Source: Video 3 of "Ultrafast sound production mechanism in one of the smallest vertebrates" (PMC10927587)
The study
The authors use high-speed video with simultaneous sound recording, micro-CT and gene expression to ask how males of Danionella cerebrum, a transparent fish 10 to 12 mm long, produce their sounds.

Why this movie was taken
It is an additional example of a vocalizing male. Groups of 3 to 4 fish, including at least one male, were kept in a small clear tank (9 × 6 × 2 cm). Sounds picked up by a hydrophone triggered the camera. The fish is lit from above with infra-red light and filmed from below through a mirror (bright field, no fluorescent marker). The image was cropped and registered so that the fish stays still. Top: the fish. Bottom: a sound trace with a time axis in ms, from about -100 to 100. We take 0 to be the current moment, but this is not stated. Recorded at 5000 frames per second (0.2 ms per recorded frame), playback 1:100; some movie frames are duplicates. The movie opens with a title card. No scale bar; genotype not stated for this clip.

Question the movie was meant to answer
Does any part of the body visibly move when the fish makes sound, and if so where, on which side, and when relative to the sound trace?

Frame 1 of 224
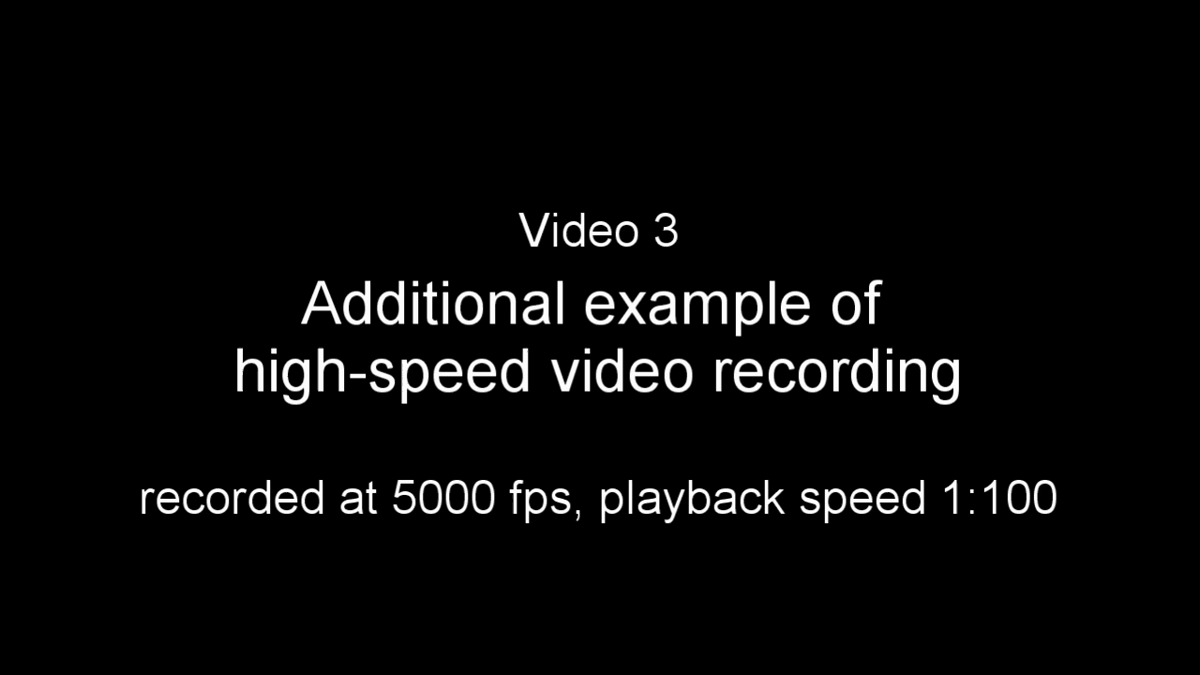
The system is a male *Danionella cerebrum*, a fish so small and transparent that its swim bladder and skeleton can be watched in the living animal. Earlier work shows that males, but not females, produce trains of short, pulsed sounds, with pulses repeating at roughly 60 or 120 per second. Anatomical studies describe a male sound apparatus on each flank beside the gas-filled swim bladder: a specialised muscle, a cartilage and a modified rib. Normally, motor neurons in the hindbrain or spinal cord would time the muscle contractions, and the compressible bladder would probably turn a brief mechanical impact or deformation into a pressure wave in the water.

What remains open is how slow muscle shortening becomes so brief a sound: the muscle might squeeze the bladder directly, or load a skeletal element that then strikes it. The two sides might also act together, alternate, or work singly. At 0.2 ms per recorded frame, the view from below should separate a slow pull from a fast release and place each against the sound pulses.

The fish's state cannot yet be judged: this frame is only the title card, with no animal or sound trace, so it shows neither rest nor calling.

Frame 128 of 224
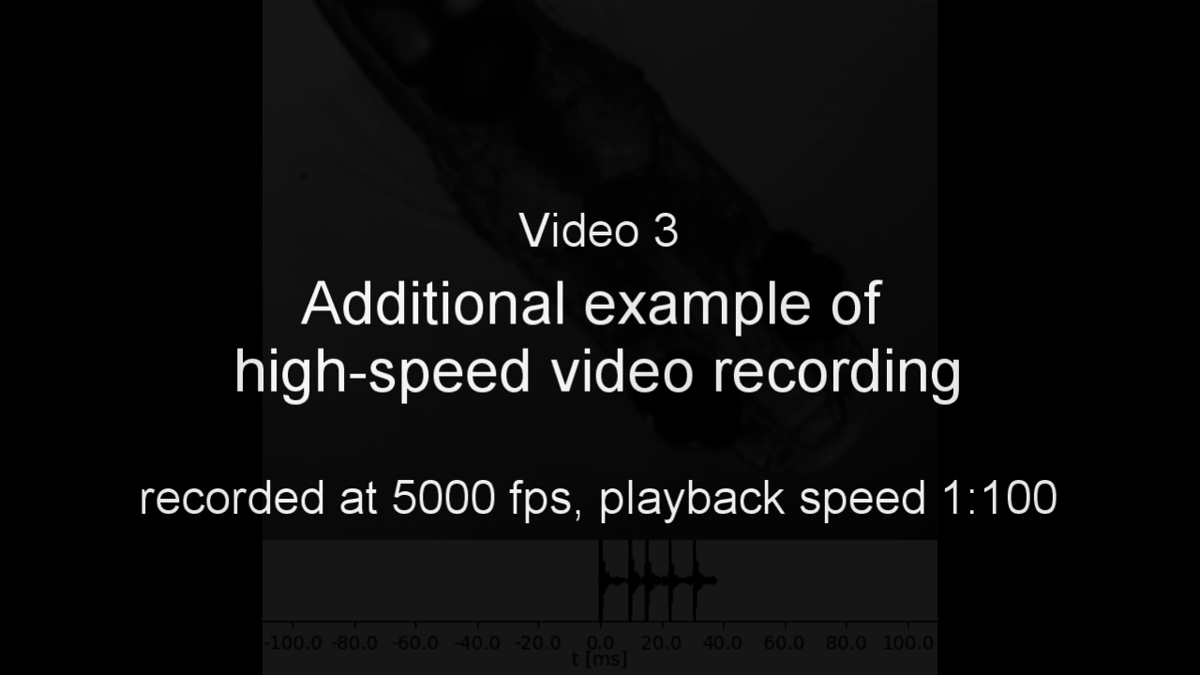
The male's sound apparatus is driving a short burst of discrete pulses rather than a continuous hum. The trace holds five sharp spikes at roughly 0, 10, 15, 23 and 31 ms, and most fall away to a low level within a few milliseconds. That shape fits a brief impulse to the body, probably passed to the water through the gas-filled bladder, with ringing in the fish or the small tank adding to the tail.

The spacing averages nearly 8 ms, close to the known 120-per-second mode, but it is uneven. Every second pulse is about 13 to 15 ms apart, near the 60-per-second rhythm, so two flanks taking turns, slightly out of step, is one guess; one irregularly firing side is another.

If 0 marks the present, the first pulse is just starting and the others lie ahead; the empty trace before 0 need not mean silence. The head, eyes and trunk are only faintly visible under the fading title, so no movement or side can be judged yet.

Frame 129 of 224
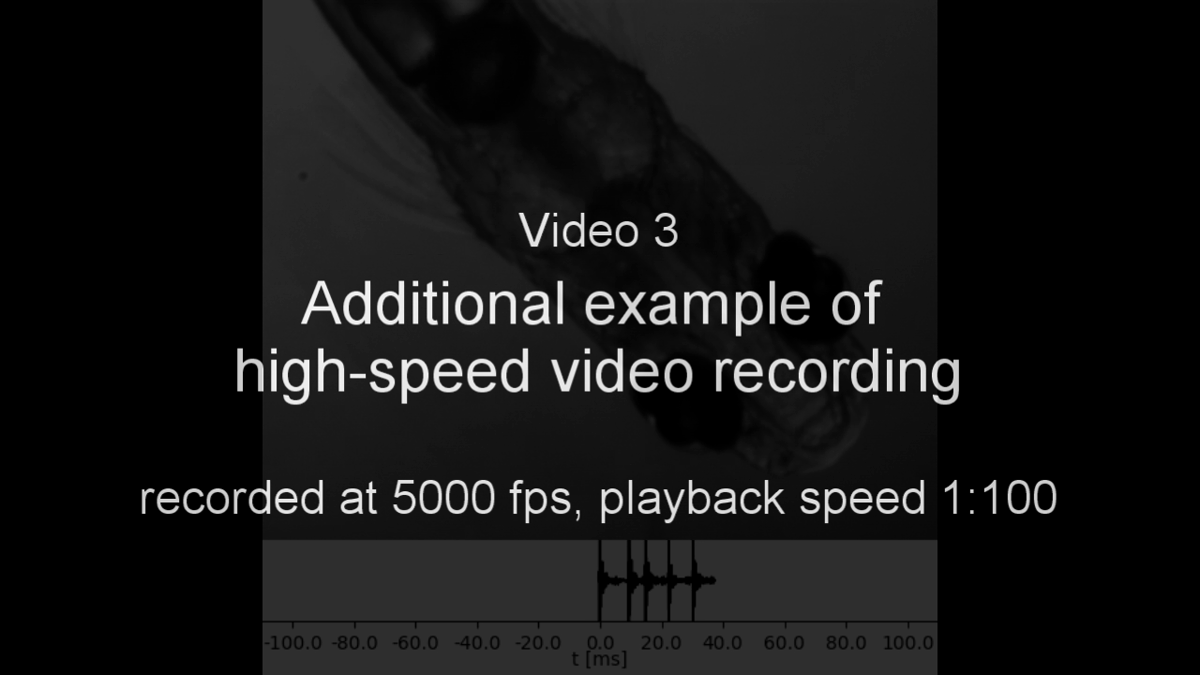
The male is probably at or just past the onset of his first sound pulse, but no muscle, rib or swim-bladder movement can be shown yet. The whole five-pulse train has slid toward earlier times by about half a millisecond or less, with its spacing intact, which supports reading 0 as the present. It leaves the remaining four pulses still to come.

The body is emerging as the title fades, so its growing contrast is not a change in the fish. The head, both eyes and the trunk keep their outline and position, although registration would hide any whole-body motion. A dark, rounded structure deep in the trunk may be the gas-filled swim bladder, since gas refracts light out of the path, but gut or pigment could also look dark. Any movement that loaded the sound apparatus for this first pulse would fall largely before the visible sequence, so the later pulses are the better test of pull, release and side.

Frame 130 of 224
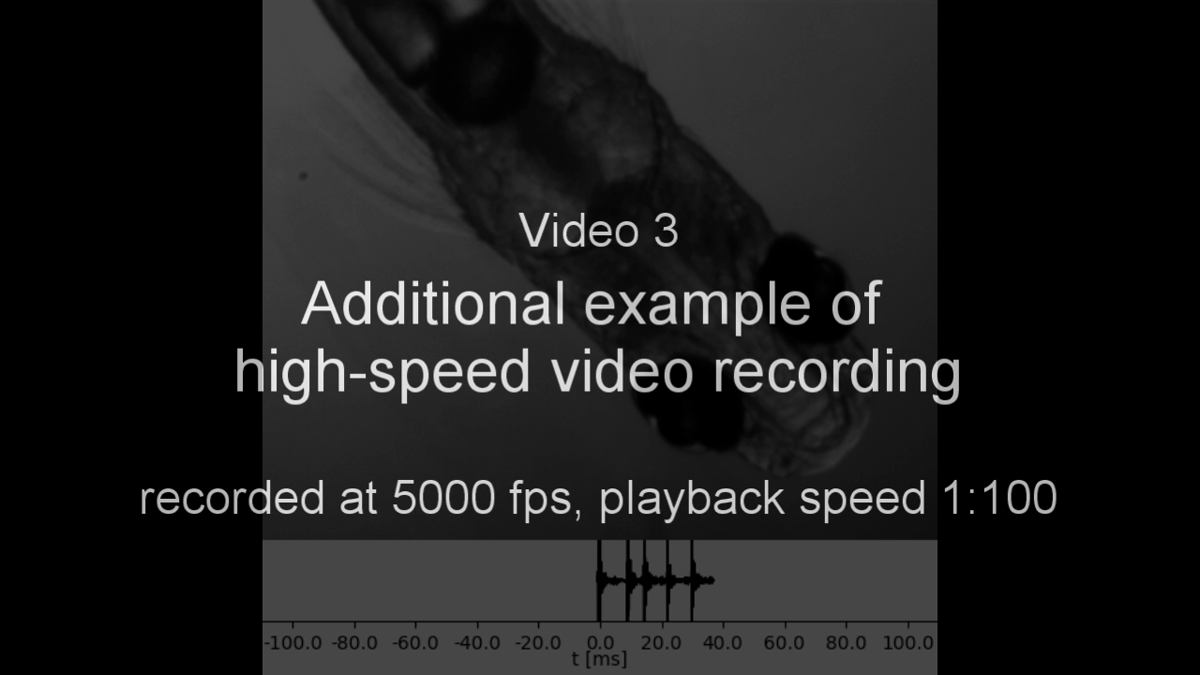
The male has probably just passed his first pulse, and no part of the sound apparatus visibly moves over this step. The pulse train shifts earlier by about 0.4 ms, with the first spike now barely past 0 and the second about 9 ms ahead. If 0 is the present, he is in the ringing tail of the first pulse, and the muscle that made it may still be shortened.

The dark, rounded structure lies well behind the eyes, with a bright patch on its tail side. That fits a gas-filled bladder bending light strongly at its edge, though this is still a tentative identification. Its outline is steady but looks lopsided: toward the head, the margin is flatter and set in on the flank away from the small suspended particle. At this contrast that could be natural asymmetry, or a dent left by the first pulse and still held, so this outline should not yet be taken as the resting shape.

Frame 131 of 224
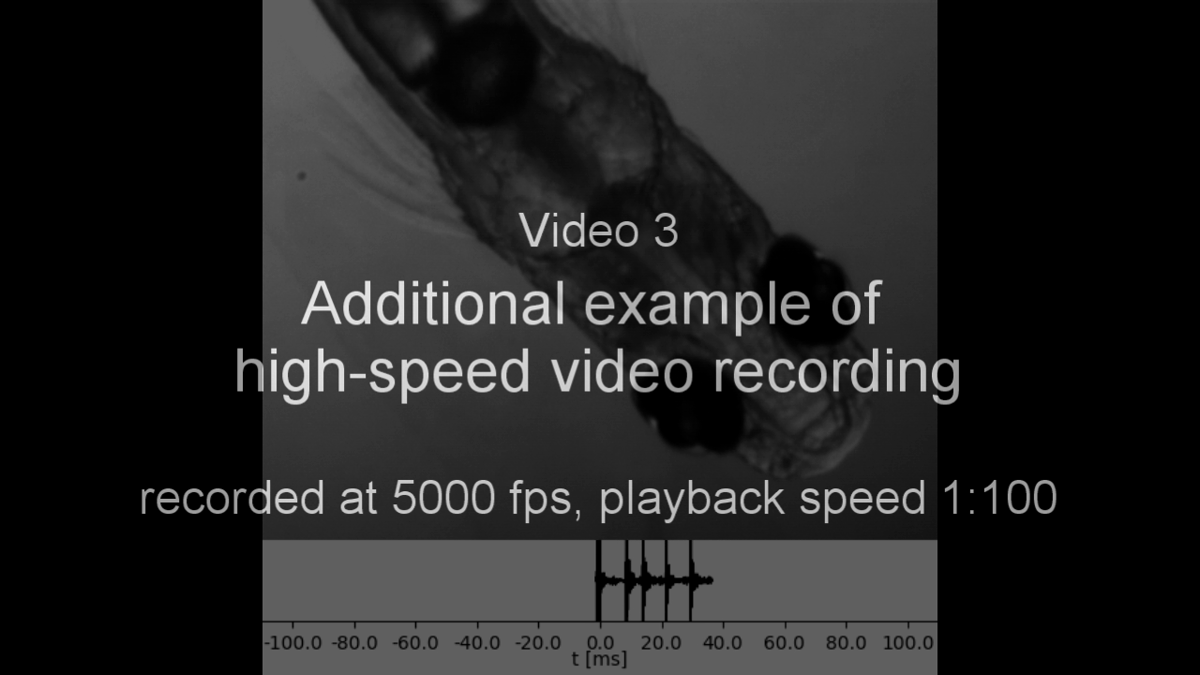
The male is in the first millisecond after his first pulse, and the probable bladder keeps a lopsided shape rather than moving. The first spike sits just past 0 and the second is about 8.5 ms ahead. On the flank away from the suspended particle, the head-end margin stays set inward, while on the particle side it remains rounded. A push from that one flank, still held after the pulse, is a likely reading; a naturally uneven bladder is the alternative.

If the same flank makes both pulses, its muscle must relax and shorten again within the gap, a demanding cycle even for fast muscle; the other flank could instead make the second.

Behind the dark structure, toward the tail, a bright area with dark margins is now clearer. This species has a swim bladder divided into front and rear parts (PMC11222163), so these are probably the two chambers, the rear one transmitting more light. The pectoral fin rays hold still, so no fin stroke accompanies this moment.

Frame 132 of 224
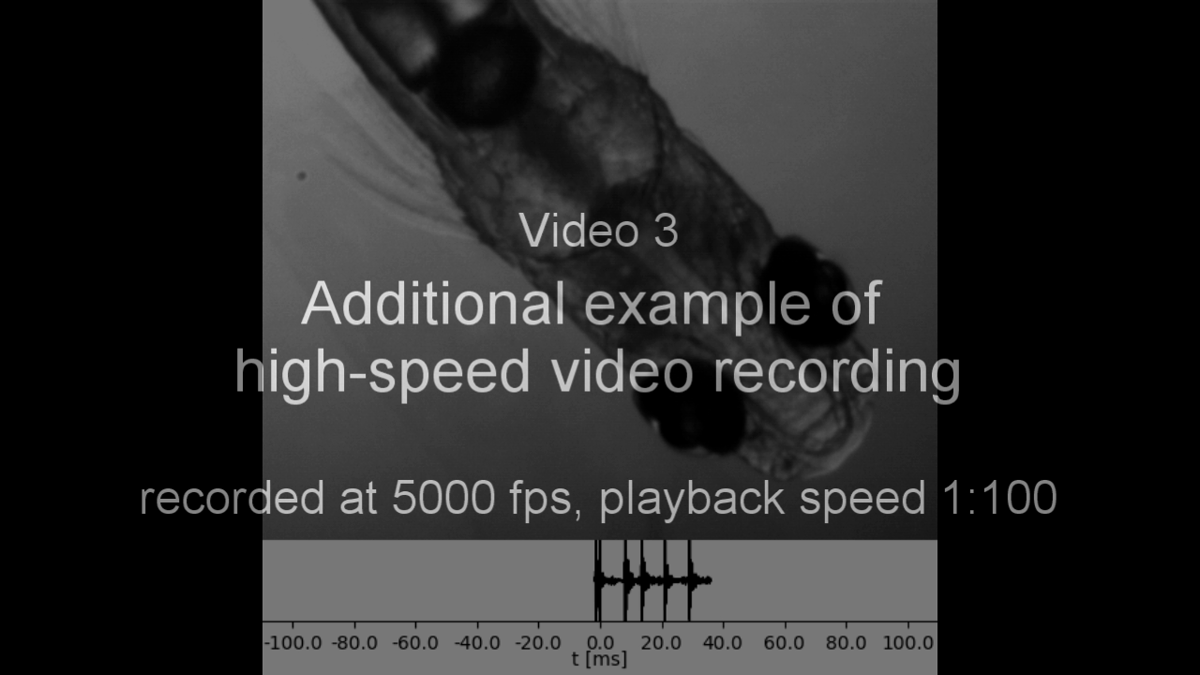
The male is now in the quiet gap after his first pulse, and his front bladder chamber probably remains compressed from one flank. A thin vertical line at 0 has separated from the first spike, which lies about 1.3 ms earlier, while the later pulses have slid toward it. The line is more likely a fixed time marker than a second sound peak, which strengthens the reading of 0 as the present.

The chamber's head-end margin is still set in on the flank away from the suspended particle and full on the particle side. It does not ring back and forth between frames as the sound decays, so the sound apparatus seems to be holding the bladder, not striking and leaving it at once. The second pulse is about 8 ms away. The jaws hold their position, giving no sign that mouth movement takes part.

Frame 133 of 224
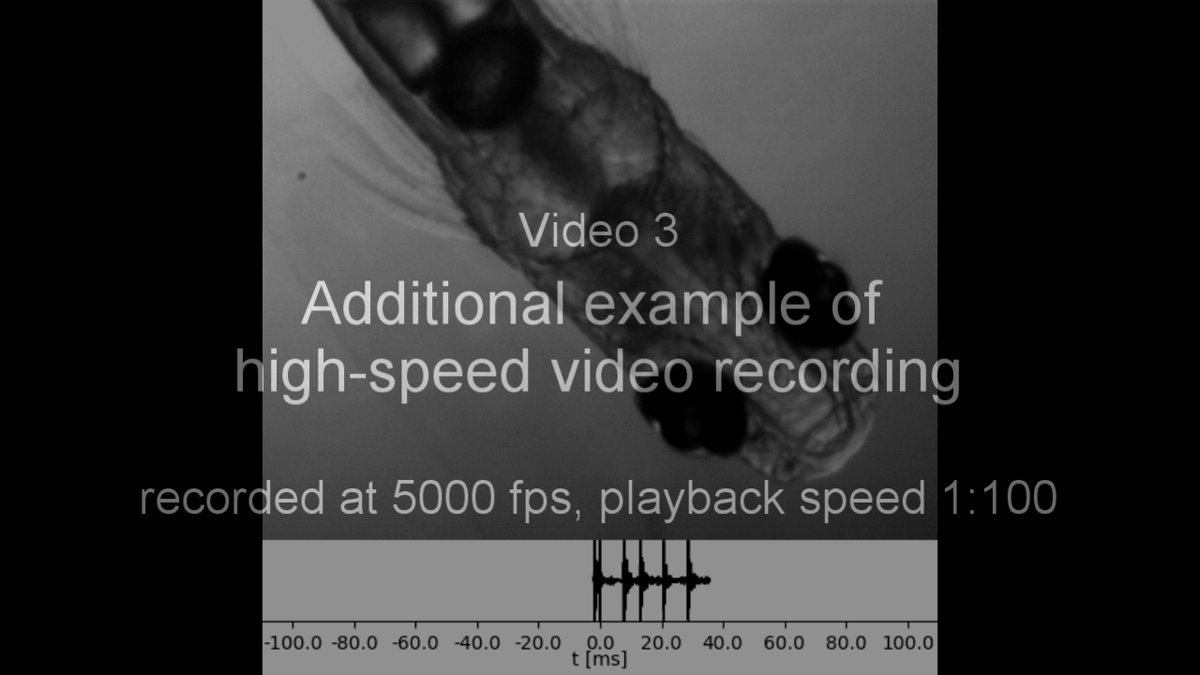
The male is still between his first and second pulses, and one flank probably still holds his front bladder chamber inward. The pulse train moves only about 0.4 ms earlier while the line at 0 stays fixed, which supports reading that line as the present. The first pulse is now about 1.6 ms past and the second about 8 ms ahead.

With the better contrast, the dark chamber shows a straightened, inset margin toward the head on the flank away from the suspended particle, and a fuller curve on the particle side. Nothing moves over this step, so the dent is being maintained; in a fish twitch muscle that would mean it has not yet relaxed. The fins and jaws do not move.

The coming second and third pulses, only 5 to 6 ms apart, will be the more telling pair: one flank would have to let go and compress again within that gap, whereas two flanks could each take one.

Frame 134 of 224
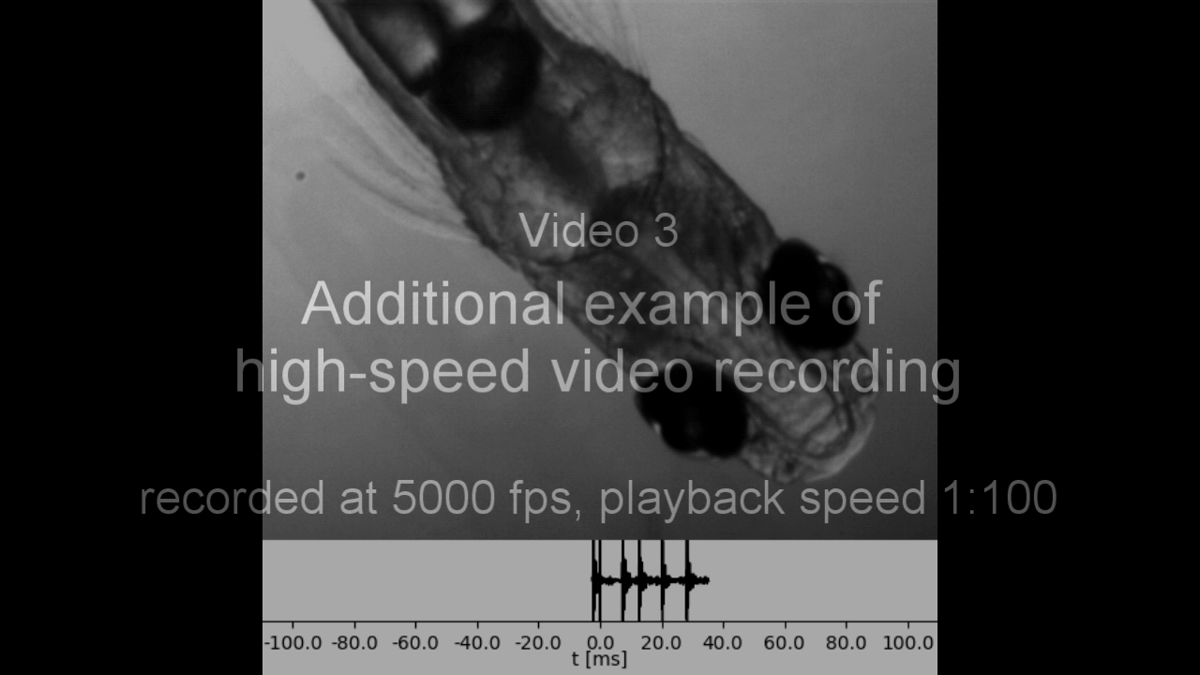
The male remains in the gap between pulses, with his front bladder chamber probably still pressed in from one side. The first pulse is now a little over 2 ms past and the second about 7.6 ms ahead. The chamber's head-end margin on the flank away from the suspended particle stays inset, and the particle-side margin stays full, with no change over this step. The jaw skeleton and the eyes also hold still, which gives no sign that the mouth takes part.

A held, one-sided dent would fit a single muscle twitch that outlasts its sound: the pulse would come from a fast phase of movement, and the steady hold would be nearly silent, as the low trace now is. If this is right, the margin should spring outward when the muscle relaxes; a margin that never moves would mean the bladder is simply asymmetric.

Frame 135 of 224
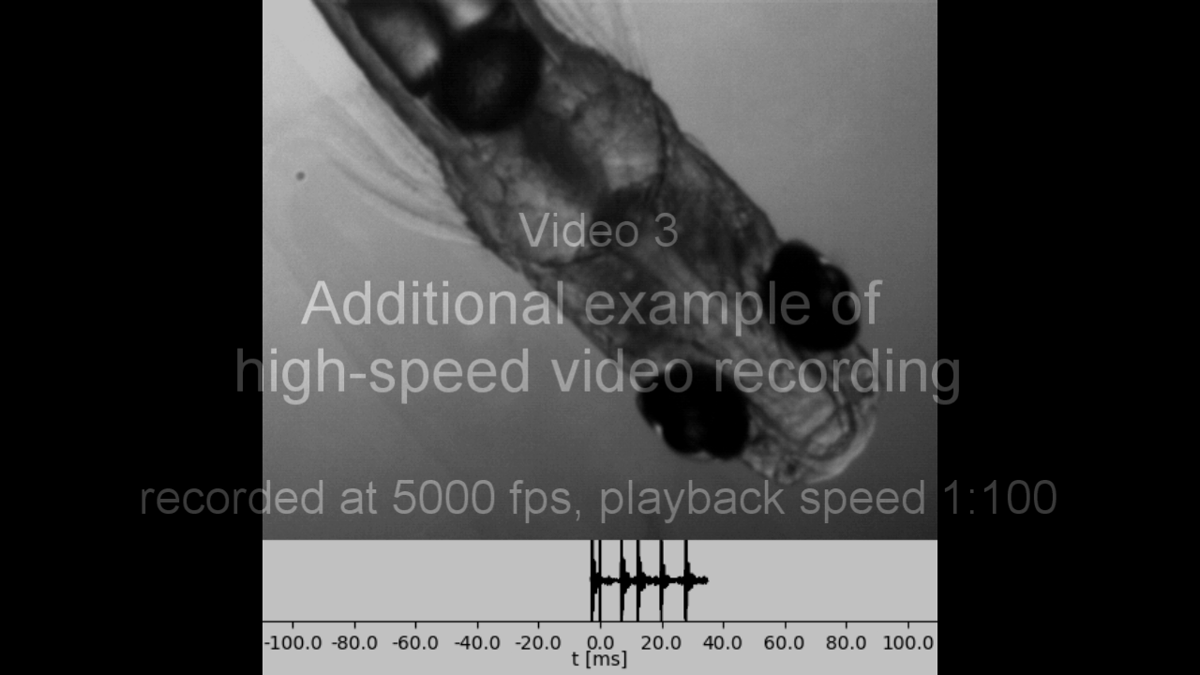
The male is still between his first and second pulses, and the one-sided shape of his front bladder chamber persists. This step covers about 0.4 ms: the first pulse is now roughly 2.5 ms past, with its sound largely died away, and the second is just over 7 ms ahead. The chamber is set in toward the head on the flank away from the suspended particle, while its other margin, the body wall and the pectoral fin rays keep their shape. Any shift of the jaws and eyes is too small to separate from registration error.

Whatever presses on the bladder, probably the cartilage carried by the enlarged fifth rib, has therefore stopped moving but has probably not returned to rest. The sound has faded while the dent remains, which suggests that the rate of bladder deformation, more than the deformation itself, makes the pulse.

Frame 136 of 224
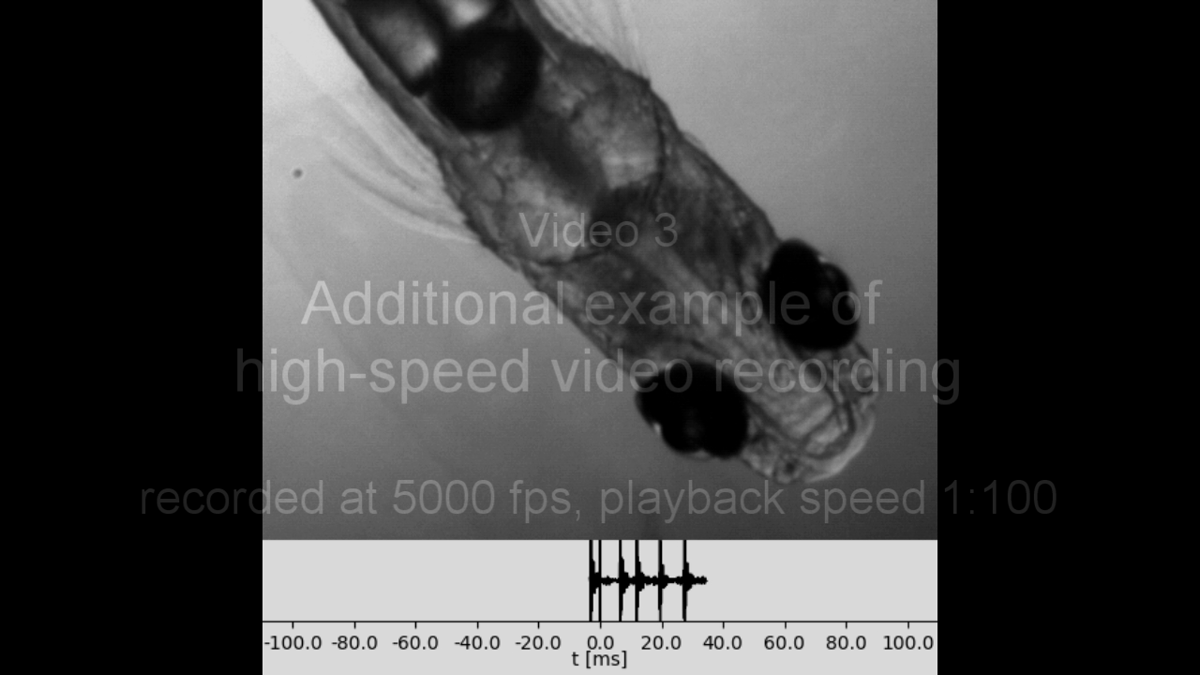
The male is still between his first and second pulses, and his front bladder chamber probably remains compressed from one flank. The first pulse is now nearly 3 ms past and the second nearly 7 ms ahead. The margin stays set in on the flank away from the suspended particle, and the opposite margin and jaw skeleton keep their shape, so neither release nor a new push has begun.

The fish himself may be gliding forward. The suspended particle shifts slightly tailward relative to his registered body, the direction expected if he advances, although a local current could also carry it. The pectoral fins show no clear stroke, so any glide would more likely be momentum from earlier swimming than part of sound production. This makes the bladder and flanks, compared with the rest of the body, the better place to look for sonic movement.

